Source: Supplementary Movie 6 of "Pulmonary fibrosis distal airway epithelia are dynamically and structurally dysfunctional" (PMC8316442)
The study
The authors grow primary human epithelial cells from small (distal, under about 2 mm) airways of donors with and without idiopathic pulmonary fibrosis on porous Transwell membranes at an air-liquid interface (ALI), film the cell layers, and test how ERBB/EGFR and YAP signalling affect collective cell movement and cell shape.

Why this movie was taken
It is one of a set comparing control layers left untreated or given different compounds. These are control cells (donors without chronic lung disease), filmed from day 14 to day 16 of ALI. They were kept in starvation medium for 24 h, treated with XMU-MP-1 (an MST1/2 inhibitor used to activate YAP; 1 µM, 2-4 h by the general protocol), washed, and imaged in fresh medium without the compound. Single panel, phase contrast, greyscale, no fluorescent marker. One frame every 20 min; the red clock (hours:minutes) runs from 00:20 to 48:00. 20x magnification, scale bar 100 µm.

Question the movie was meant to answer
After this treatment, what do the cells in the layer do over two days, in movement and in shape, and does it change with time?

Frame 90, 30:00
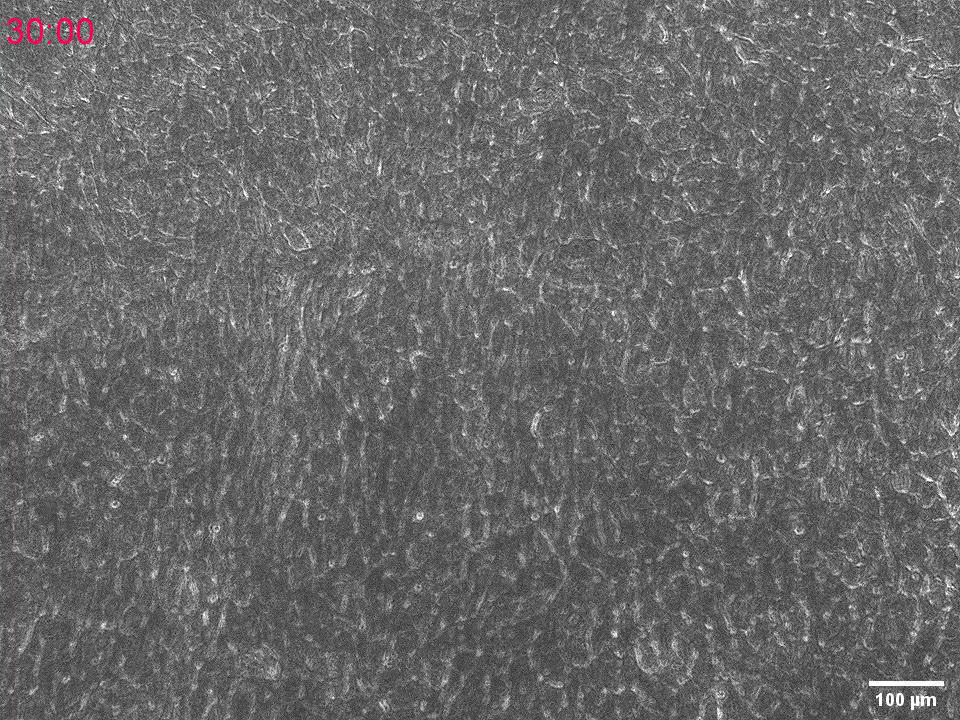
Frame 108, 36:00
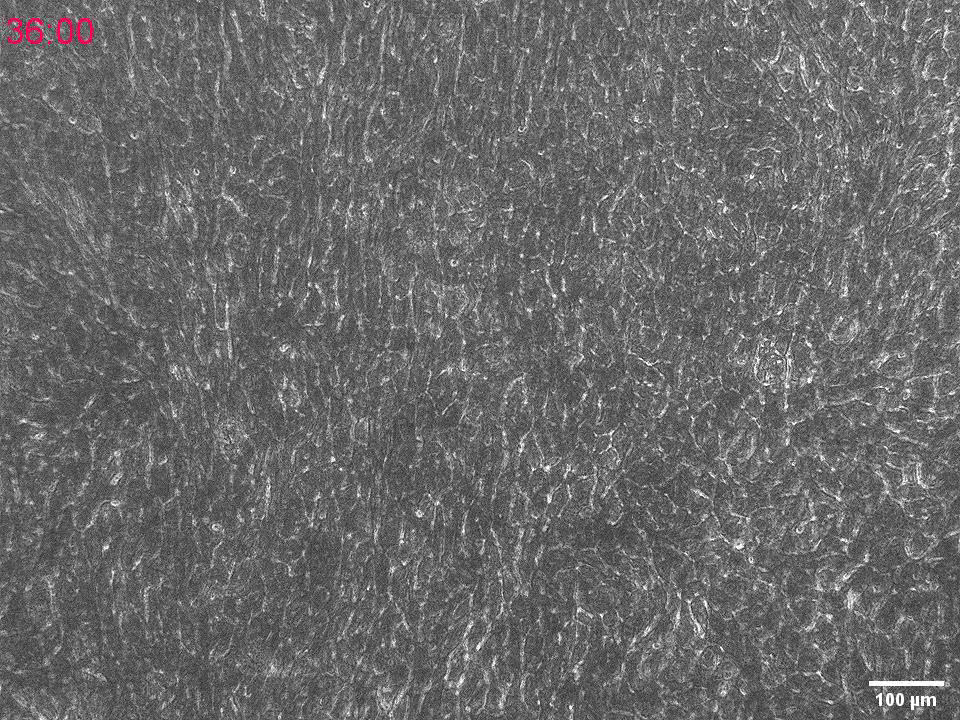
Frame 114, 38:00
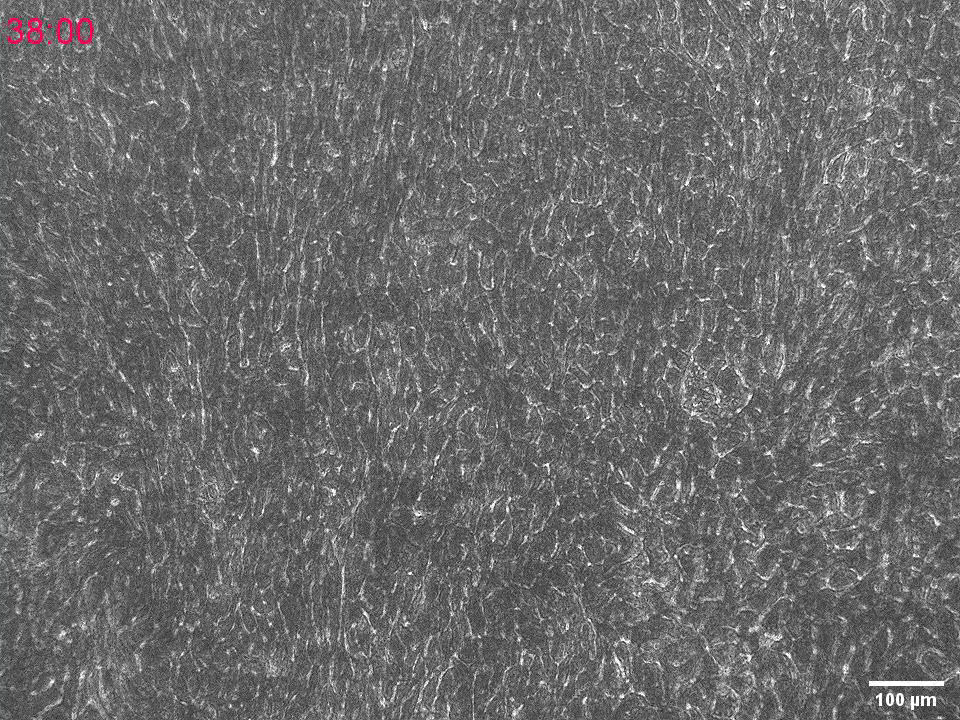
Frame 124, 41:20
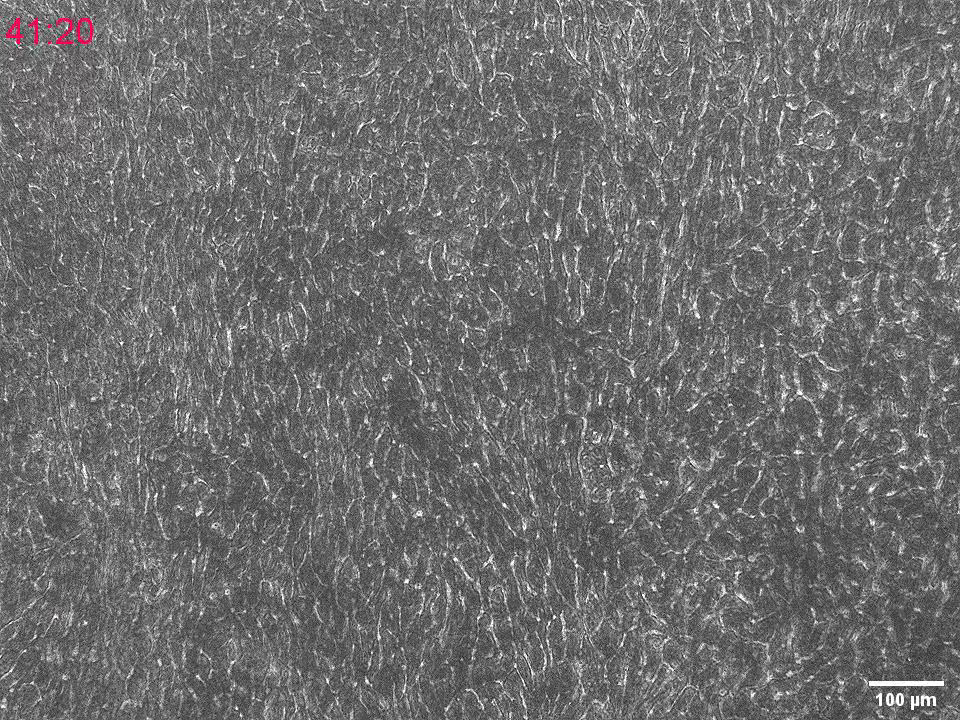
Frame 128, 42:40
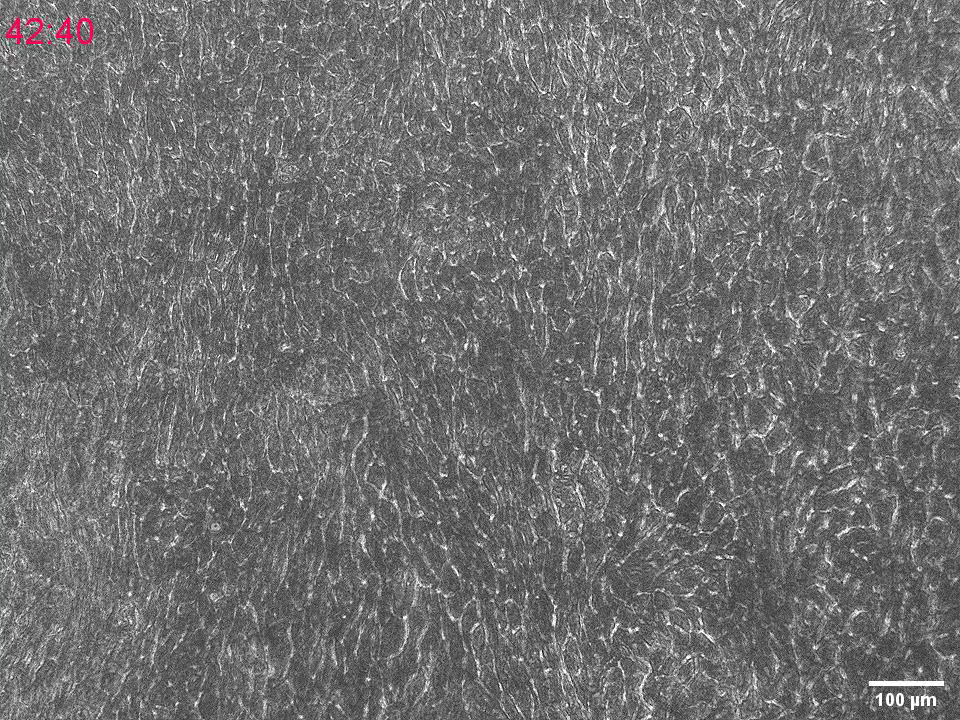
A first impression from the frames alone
Border direction stays fixed in space for about 18 h while the cells carrying it are replaced. Seen: steep parallel borders spread by 28:40-31:20 and still dominate much of the outer half and middle at 48:00. Cells meanwhile stream at tens of µm per hour and their direction turns. At these speeds many cells would cross several hundred µm, so incoming cells must keep adopting the local direction, or arrive already aligned. Inference: the orientation behaves partly like a standing field, not a pattern carried by particular cells. Candidates are sustained insert-scale tension, matrix laid down and aligned by earlier cells, or membrane or insert geometry. Matrix memory would be the novel possibility, because it could let one episode of flow guide later cells.

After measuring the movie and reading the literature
Steady stretching flow keeps incoming cells aligned
In one film of a moving sheet of human airway cells, the cell borders pointed the same way on average for about 18 hours while about two thirds of the cells in view were replaced, and the squeezing and stretching that each group of cells had just been through predicted its border direction better than the history of the place it entered.

What came out against or could not be tested comes first. Film cannot show cause: no one stretched the sheet or bared the matrix. This is one field with one turn of direction. A whole-field sum of past strain fits this movie well but fails in the IPF movie (R2 about 0) and fits the AREG movie only partly (0.35-0.50). Over 9 h the strain rule lowers the angle error but explains no variance around the late mean. Movie 8 also holds a mean direction for 16 h, so the steadiness is not unique.

The observation stands. From about 30 to 48 h the cell borders keep a mean direction of 88-94 degrees, while the sheet streams, turns its course, and two thirds of the material in view at frame 86 leaves. Only the mean is fixed; local detail fades within hours.

What holds it? The reader offered tension, geometry or matrix memory. The flow supplies a simpler candidate. From 24 h on it squeezes the sheet horizontally and stretches it vertically (axis 91-104 degrees), turning vertical 4-5 h before the borders do. Points entering at the right edge are nearly unaligned, 39% of 180, and reach 90% of 143 after 5 h. From an interior line many are already aligned and more become so.

Following groups of cells for 3 h, adding the strain along their path to their starting shape raises R2 from 0.48-0.52 to 0.74-0.81 in 3 of 3 flowing movies. Strain in the following 3 h adds nothing, which favours strain before shape. Rules from Movie 7, Movie 8 or the early part of this movie predict late borders to 8.2-8.3 degrees, against 12.2 from starting shape and 18.7 from place history. Matched for starting shape, strongly vertical groups lose order in 77% of 121 samples when stretched the other way, against 38% of 722 when strongly stretched vertically. These are overlapping tiles at 13 time points, not independent cells.

A small place-history term remains in Movie 6 and late Movie 7 but is not clear in Movie 8. Matrix memory is thus not needed, nor strictly excluded. That the strain axis persists because a stream slows and turns at the left is inference.

The paper plots speed and elongation; Fig. 2m shows steeply elongated cells, and Supplementary Figs 3, 5 and 11 show speed and shape, none with direction. The rule that tissue shear builds relaxing elongation is established in the fly wing (PMC4574473). This is a new case of a known kind.

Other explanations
1. Matrix or place memory as an important contributor (about 10%). For: place-history coefficient 0.16 (CI 0.11-0.22) in Movie 6, 0.15 (0.09-0.20) late, 0.12 (0.04-0.17) in late Movie 7; it adds to the 9 h prediction of late Movie 6 (R2 0.04-0.11 against about 0). Against: over 3 h it adds only 0.009-0.015 to R2; the mirror-image place gets 0.08 (0.04-0.13) in Movie 6; Movie 8 0.03 (-0.02 to 0.10). The 32-43 deg order held for much of the first 16 h was later lost. Noise in starting shape could produce such a term.
2. Cells arrive already aligned (about 5%). Against: near-isotropic at the edge. For: 75% already aligned at the interior line.
3. Insert-scale tension or well geometry (about 10% as the direct cause). Not testable in this view; it may also be why the strain axis persists, so it partly overlaps with the best explanation.
4. Membrane grooves or optics as the cause of the vertical axis: against, the axis was about 40 deg earlier in the same field and differs in Movies 7 and 8. A weak fixed bias near 40 deg (Movie 5, |Q| 0.10; offset about 0.05 in Movie 6) may be optical.
5. Borders follow the flow direction: against for 28-44 h (-0.13 to 0.11); not excluded at other times, when alignment reached 0.67 in Movie 6 at 20-24 h, 0.58 in its last 4 h and 0.56 in Movie 7.

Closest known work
Nearest, PMC4574473 (opened), Drosophila pupal wing: tissue shear rate = corotational change of cell elongation + shear from rearrangements, with a relaxation time. Same: strain builds elongation that relaxes. Differs: fly wing in vivo, segmented cells, attached margin; here human airway sheet, texture-based direction.
PMC7542457 (opened), human bronchial sheets unjammed by compression: orientation packs grow from 45 to 237 cells over 24-72 h. Same: airway unjamming with growing shared orientation. Differs: passages read do not link orientation to strain rate or test place against cells.
PMC8257581 (opened): isolated MDCK, Caco2 and RPE1 cells leave footprints (fibronectin and laminin shown for MDCK) that guide later movement. Makes memory plausible, but for paths of isolated cells.
Abstracts only: PMC7613005, PMC10151827, PMC7075903. The search for the Maxwell-fluid monolayer paper did not return it.
LEFT AS NEW: only that a steady mean direction in an unjammed airway sheet, with cells passing through, can be predicted over 3 h from strain along their path. No search found this stated for airway sheets; the searches were few.

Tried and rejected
First PIV run returned nothing; rerun movie by movie. Rejected as main cause: borders following flow during 28-44 h; cells arriving aligned; place history as main 3 h predictor. My own earlier claims withdrawn or narrowed after a check: the whole-field leaky sum as support (does not transfer to Movie 8); no long fixed direction elsewhere (Movie 8 holds 16 h); loss of order under opposite stretch, first shown without matching starting shape, so partly regression to the mean, now matched; comparison of the 8 deg error only with 17.5 deg from place, when starting shape alone gives about 12 deg. Controls run: mirror-place strain and history, future strain, cross-movie and early-to-late transfer, 3 h and 9 h horizons, four texture scales, synthetic warp, interior start line. Not done: single-cell segmentation, independent stage-drift measurement (a uniform shift creates no strain), separation of cell layers.

